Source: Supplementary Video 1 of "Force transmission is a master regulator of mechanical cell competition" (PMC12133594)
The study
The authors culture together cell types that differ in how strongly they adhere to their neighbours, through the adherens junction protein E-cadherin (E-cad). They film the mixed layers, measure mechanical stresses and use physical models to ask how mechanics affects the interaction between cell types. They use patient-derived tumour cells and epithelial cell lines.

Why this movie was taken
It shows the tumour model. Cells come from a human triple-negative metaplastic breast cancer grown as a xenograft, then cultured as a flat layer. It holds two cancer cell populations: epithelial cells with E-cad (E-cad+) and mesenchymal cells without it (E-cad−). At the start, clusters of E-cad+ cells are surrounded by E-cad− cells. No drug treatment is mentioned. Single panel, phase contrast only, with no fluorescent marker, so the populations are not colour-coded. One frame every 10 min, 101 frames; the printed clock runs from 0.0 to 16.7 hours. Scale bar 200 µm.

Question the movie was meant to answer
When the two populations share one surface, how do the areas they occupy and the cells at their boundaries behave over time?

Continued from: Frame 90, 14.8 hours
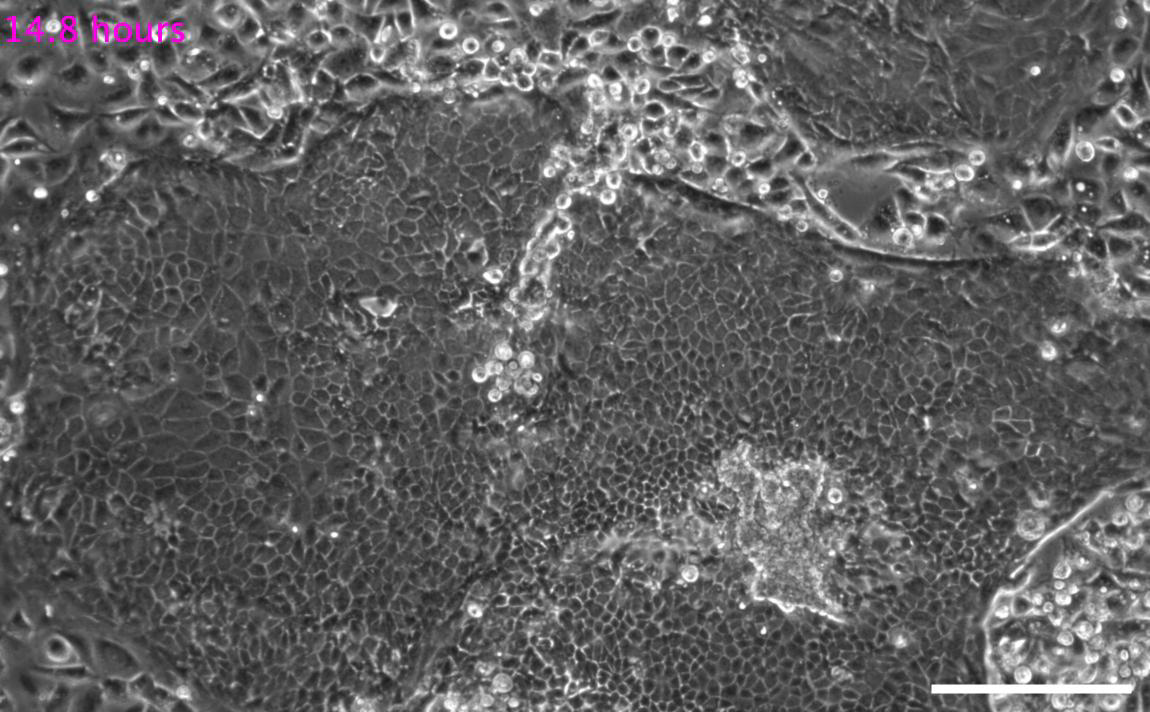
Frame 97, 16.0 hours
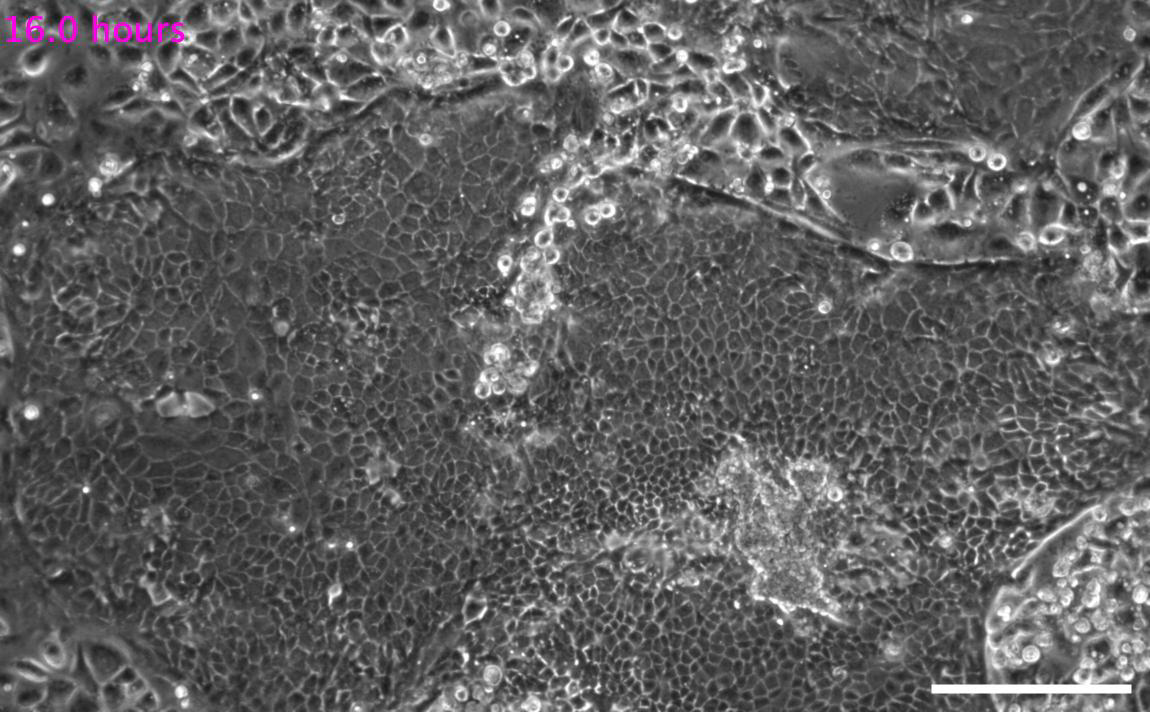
The E-cad+ sheets now almost cut the E-cad− strip off from its parent territory. Between about 15.3 and 15.7 hours, the crowded clump at its mouth thins to a narrow string of cells bending toward the remaining E-cad− cells. A dark, flat patch about 40 µm wide, bordered by pointed cells, opens beside it. The patch could be the edge of the left E-cad+ sheet spreading across the mouth, or E-cad− cells flattened or pulled apart there. The left island's upper border also gains roughly 5–8 µm, which supports closure from that side. The lower-right island's lower outer front stays still, so the remaining advance is concentrated near the mouth.

The sharp inner end of the lower-right rim becomes indistinct near the mouth, so the pinch is not symmetric. The strip's neck becomes a chain of separate round cells while its lower end holds within 10 µm, so confinement without emptying persists. A pair of round cells beside the neck lies over cobblestone, suggesting that weakly held cells are left on top as sheets close.

E-cad− cells in the pocket beyond the left island's lower margin spread into angular shapes, so rounding is not general.

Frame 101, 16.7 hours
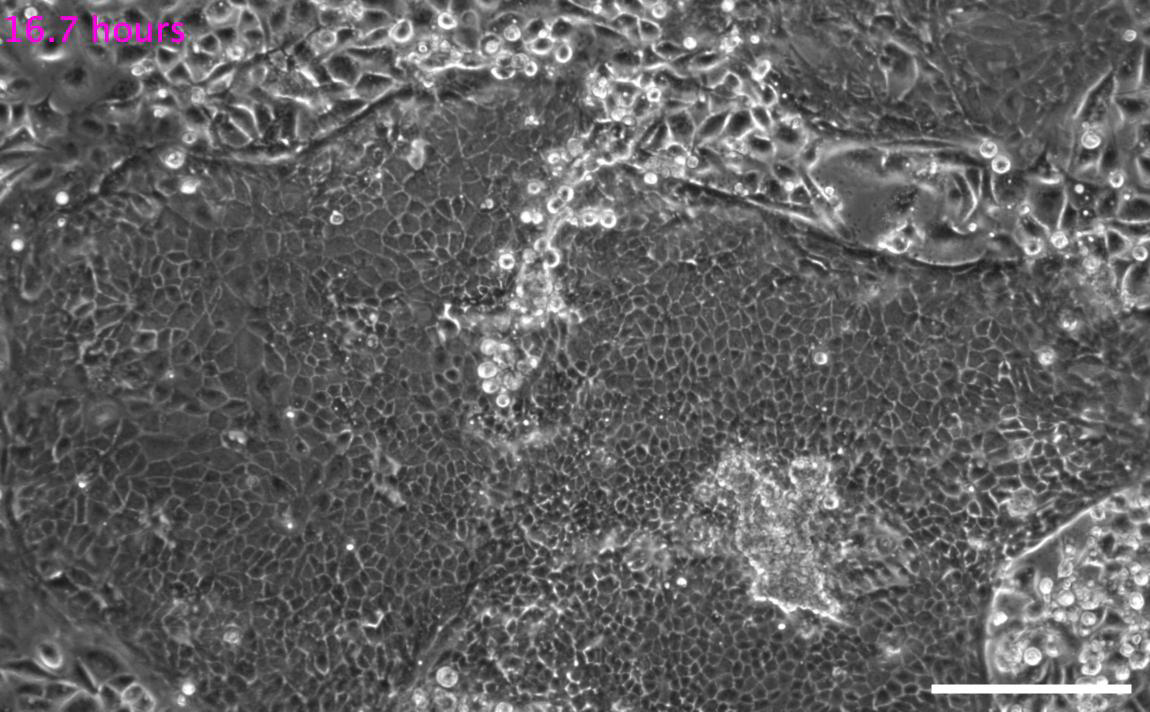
The left E-cad+ sheet now occupies more of the strip's mouth. The dark patch loses its pointed surroundings and blends into that sheet's smooth surface by 16.3 hours, so the sheet reaches some 30 µm across ground that E-cad− cells had held, while the rest of its upper border near the mouth gains only about 5 µm. This favours the first explanation I gave for the patch, a spreading E-cad+ edge. The lower-right sheet's rim can again be followed almost to the mouth, so its indistinct inner end was temporary and both sides still pinch.

E-cad− cells are not cut off: a thin cord still joins the strip to its parent territory, and its lower end stays within 10 µm. The detached rosette tightens, then loosens in place, and the round cells beside the neck stay parked over cobblestone.

Over 16.7 hours, the two large E-cad+ sheets gained ground along almost every edge and kept cohesive rims, the third island gave way along its lower margin, and trapped E-cad− cells persisted. Crawling, pressure and rim tension remain inseparable without stress measurements.

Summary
E-cad+ tumour cells behave as cohesive sheets. Their E-cad junctions probably couple neighbouring cortices so that edges carry load together. The presumed E-cad− cells (identified by shape, without a marker) rearrange individually. The populations are sorted at 0.0 hours. Over 16.7 hours both large E-cad+ islands expand along almost every visible edge. The left island's upper border and the lower-right island's upper border and outer front each gain roughly 55–100 µm, about 3–6 µm per hour, and the outer lobe more. The lower outer front stops near 11 hours, the upper border's outer part near 14 hours. The cobblestone behind flows outward too, faster near the edges. The left island also covers most of the E-cad− ground at its outer and lower margins. The third island behaves differently: its outer side edge gains about 40 µm by 10 hours, but its lower margin withdraws 20–50 µm after about 7 hours. Between the large islands, the strip loses its lower cluster by about 4.0 hours; those round cells probably sit loosely on the E-cad+ layer and are moved by fluid. The attached part is pinched from its sides and retracts its lower end about 70 µm between 2.8 and 14.8 hours, yet a thin cord persists at 16.7 hours. Long cells line many borders, which stay smooth without leader cells breaking away.

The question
The movie largely answers this. E-cad+ cells take over area: classified by texture, they hold about 44% of the field at the start and about 63% by 13.5 hours, then level off (uncertain by a few percent). Boundaries stay sharp, with little mixing, and often smooth into arcs (7.7, 11.2 and 16.7 hours). E-cad− cells at borders lengthen, round up or crowd, often reversibly. Tracked patches of the two large sheets grow by about 20–85% in area, and their count of outlined cells rises in most roughly in step, so the sheets probably add cells by division more than they stretch them; divisions were not counted directly. The driving force stays open: crawling, growth pressure, rim tension and E-cad− retreat could all contribute. Phase contrast measures neither stress nor E-cad.

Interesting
1. Round cells over the E-cad+ sheet move as coherent groups, even reversing by 10.3 hours. One group seems to leave an E-cad− pocket as it closes, near 11.5 hours. They may be shed E-cad− cells that keep another adhesion system, or dying cells. Location on top: fairly sure; identity: unsure. Test with confocal stacks, viability dye, and E-cad and N-cadherin staining.

2. The attached strip keeps a length of roughly 130–155 µm after 2.8 hours, because its mouth moves into the parent territory about as fast as its lower end retracts. The sheets may enclose new E-cad− cells at one end while displacing others at the far end. Measured positions: confident; exchange of cells: a guess. Test by tracking labelled nuclei, imaging focal adhesions, and laser-cutting the surrounding rim.

3. The lens-shaped E-cad− pocket moves without shrinking: between 8.3 and 16.7 hours the lower-right sheet advances about 35 µm on one side and the third island withdraws by a similar amount on the other. E-cad− cells could transmit pressure from one sheet to the other, or the third island could contract by itself. Displacement: confident; force transmission: a guess. Test with traction and stress mapping, and by ablating the pocket. The pocket's broad, smooth ground could be a thin cell or bare surface; a membrane label would tell.

